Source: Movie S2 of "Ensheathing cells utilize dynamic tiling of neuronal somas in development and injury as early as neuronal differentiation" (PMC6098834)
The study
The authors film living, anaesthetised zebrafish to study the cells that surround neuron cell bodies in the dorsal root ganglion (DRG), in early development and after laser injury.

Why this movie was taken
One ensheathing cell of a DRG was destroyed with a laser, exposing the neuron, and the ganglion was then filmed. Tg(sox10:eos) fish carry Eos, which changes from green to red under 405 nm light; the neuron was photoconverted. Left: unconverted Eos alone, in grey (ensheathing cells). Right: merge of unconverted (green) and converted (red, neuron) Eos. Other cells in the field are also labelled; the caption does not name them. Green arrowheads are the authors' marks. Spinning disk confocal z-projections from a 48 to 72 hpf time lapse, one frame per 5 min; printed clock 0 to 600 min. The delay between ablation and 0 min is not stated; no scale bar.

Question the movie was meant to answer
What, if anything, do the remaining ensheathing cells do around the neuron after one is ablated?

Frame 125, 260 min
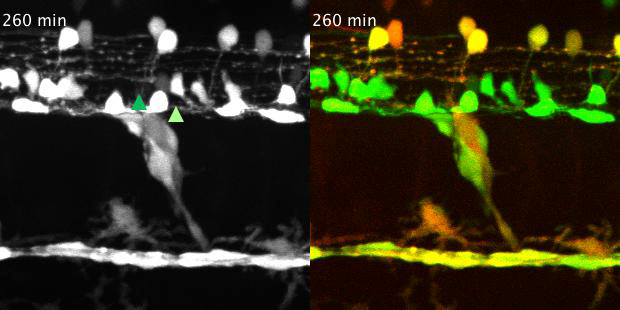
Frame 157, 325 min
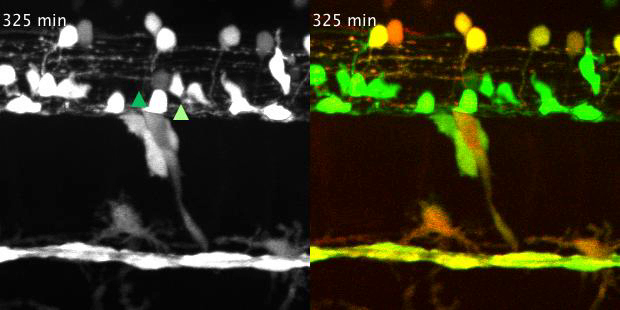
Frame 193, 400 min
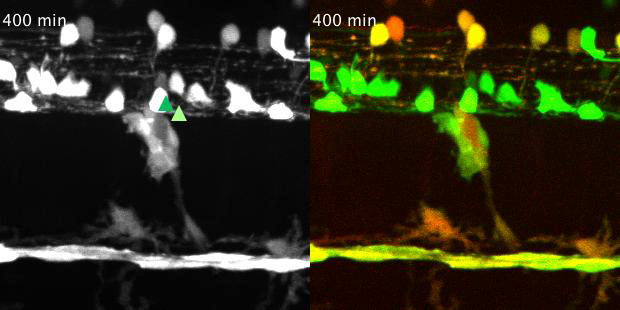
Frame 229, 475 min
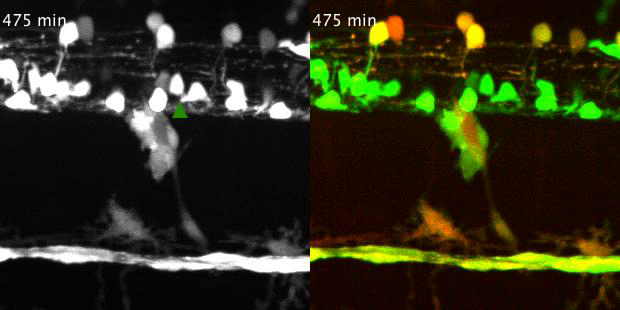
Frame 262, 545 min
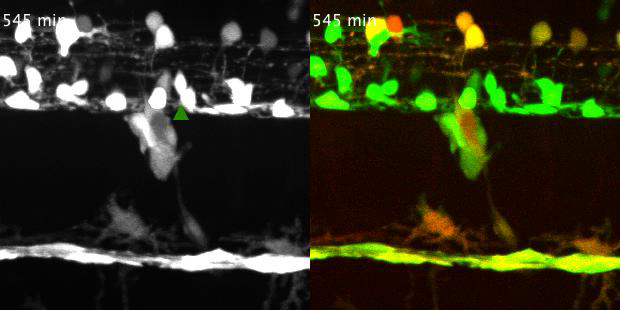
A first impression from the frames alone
A surviving ensheathing cell divides while pressed against the neuron, and its daughters take different positions. Seen: the lower cell smooths, rounds and brightens by about 350 min. A dark bar crosses it at 350-360 min, and a cleft separates two daughters by 370-375 min. The lower daughter becomes a ragged sheet over the lower soma by 400 min, while the upper one lies elongated along the flank. The ablation question is framed around glia extending, so in-place proliferation is a second way to replace a lost cell. Known: non-neuronal DRG cells also divide in uninjured fish at this age, so injury need not be the cause. Inference: the different shapes could mean different fates (one glial, one progenitor or neuronal) or only different space to spread into.

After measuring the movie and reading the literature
A wrapping cell divides beside an exposed neuron
In one zebrafish ganglion filmed after a wrapping cell was destroyed, a surviving cell divided beside the sensory neuron in about half an hour; its two daughters seem to stay at the neuron's lower end, and such divisions are already known in unhurt fish.

Untested first: one ablated ganglion cannot show that ablation caused the division, and there is no fate marker. What remains is one division in one ablation movie, and a correction to the daughters' positions.

The lower cell beside the neuron rounds up from 340-345 min and pulls its lower tip up by about 14 pixels. It brightens from 157 +/- 15 to about 229 and carries a dark transverse bar at 350-365 min. A cleft and blebs follow at 370-375 min, and the daughters flatten by 380-390 min. The neighbouring neuron does not brighten, so gain or focus is not the cause. Repeated frames were removed, leaving 5 min sampling.

The first reader took the long bright streak on the upper flank for a daughter. It is visible before the cell cleaves and is greener. In unclipped pixels at 370-445 min its red-to-green ratio is 0.33 +/- 0.04, nearer to the upper-left cell (0.26 +/- 0.04) than to the lower daughter (0.45 +/- 0.04). The upper daughter appears to be a short wedge just above the lower one. Two results weaken this: the left edge of the lower cell (0.42 +/- 0.05) overlaps the streak in range, and red from the neuron mixes into the boxes. I put it at about 85%. If right, the case for unlike daughters loses much of its basis, although the lower one is a thinner, dimmer sheet. By 520-600 min the pole looks much as before.

Nothing here ties the division to the injury. It comes about six hours into the clock, and the authors' arrowheads merge at the dorsal edge by 440-460 min, away from the daughters. Unablated Movie S1 holds one probable division, in an axon-associated cell. S3 and S4 show none, but those fish are a day older and many cells are saturated.

The source paper reports this behaviour in uninjured ganglia, where dividing ensheathing cells briefly expose the neuron (11 neurons). After ablation it names division as a possibility, then concludes that existing cells rearrange. None of its eight figures shows a division after ablation. An earlier study filmed Eos-positive DRG cells dividing and found like and mixed clones.

Verdict: a well-resolved example of known proliferation in a setting the paper did not describe. Counting divisions in ablated, sham-ablated and untouched ganglia would settle the cause.

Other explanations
1. Ablation-triggered proliferation, about 15-20%. For: it follows ablation in the same ganglion. Against: about 6 h into the clock (delay after ablation unknown); the authors' arrowheads merge at the dorsal edge (x about 176-178, y about 111-113) by 440-460 min, while both daughters lie ventrally. Undecidable without controls.
2. Asymmetric fate (glia vs neuron or progenitor), at most 10%; compatible with either cause. For: mixed clones occur in this ganglion (PMC3438120, 6 SN-NN clones). Against: the striking shape contrast rests partly on a probable neighbour; no fate marker; about 225 min of follow-up.
3. The streak really is part of the upper daughter, about 15%. For: it touches it; ratio at the lower cell's left edge overlaps the streak. Against: present before cleavage; greener.
4. Not a division, about 2%. Against: bar, cleft, blebs, respreading, steady neuron intensity.
5. Separate identity question: a Schwann-like axon-associated cell rather than a soma-ensheathing cell, about 25%; it sits at the lower pole beside the axon.

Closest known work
Nearest: PMC6098834 (source, opened). Same: ensheathing-cell division in the zebrafish DRG with brief retraction from the neuron. Differs: its scored divisions are in uninjured ganglia.
PMC3438120 (opened): Eos+ non-neuronal DRG cells filmed dividing (30-57 hpf) and giving neurons; 4-6 dpf clones: 12 NN-NN, 4 SN-SN, 6 SN-NN. Differs: no ablation; replacement by neighbours after ablation is left for future study.
PMC10564127 (opened at selected words): satellite glia proliferation discussed; no ensheathing-cell ablation in the passages read.
Abstracts only: PMC5333849, PMC6489353, PMC9433091.
Left as new: one undescribed example of a division in an ablated ganglion; nothing about cause.

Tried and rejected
Gain or focus change: neuron box did not brighten. Drift: about 1 px or less at sampled time points. Repeated frames removed. Threshold segmentation of the ganglion merged the glia. A check's colour ratios are discarded: I swapped the red and green backgrounds; a check repeats the test correctly. Clipping as the cause of the colour difference: it persists in unclipped pixels. Red bleed from the neuron: present near the neuron, but the plateau across the mitotic body argues against it as the whole cause; partial bleed remains possible. DRG division in S3 and S4: none seen by eye, many cells saturated, so weak evidence of absence.

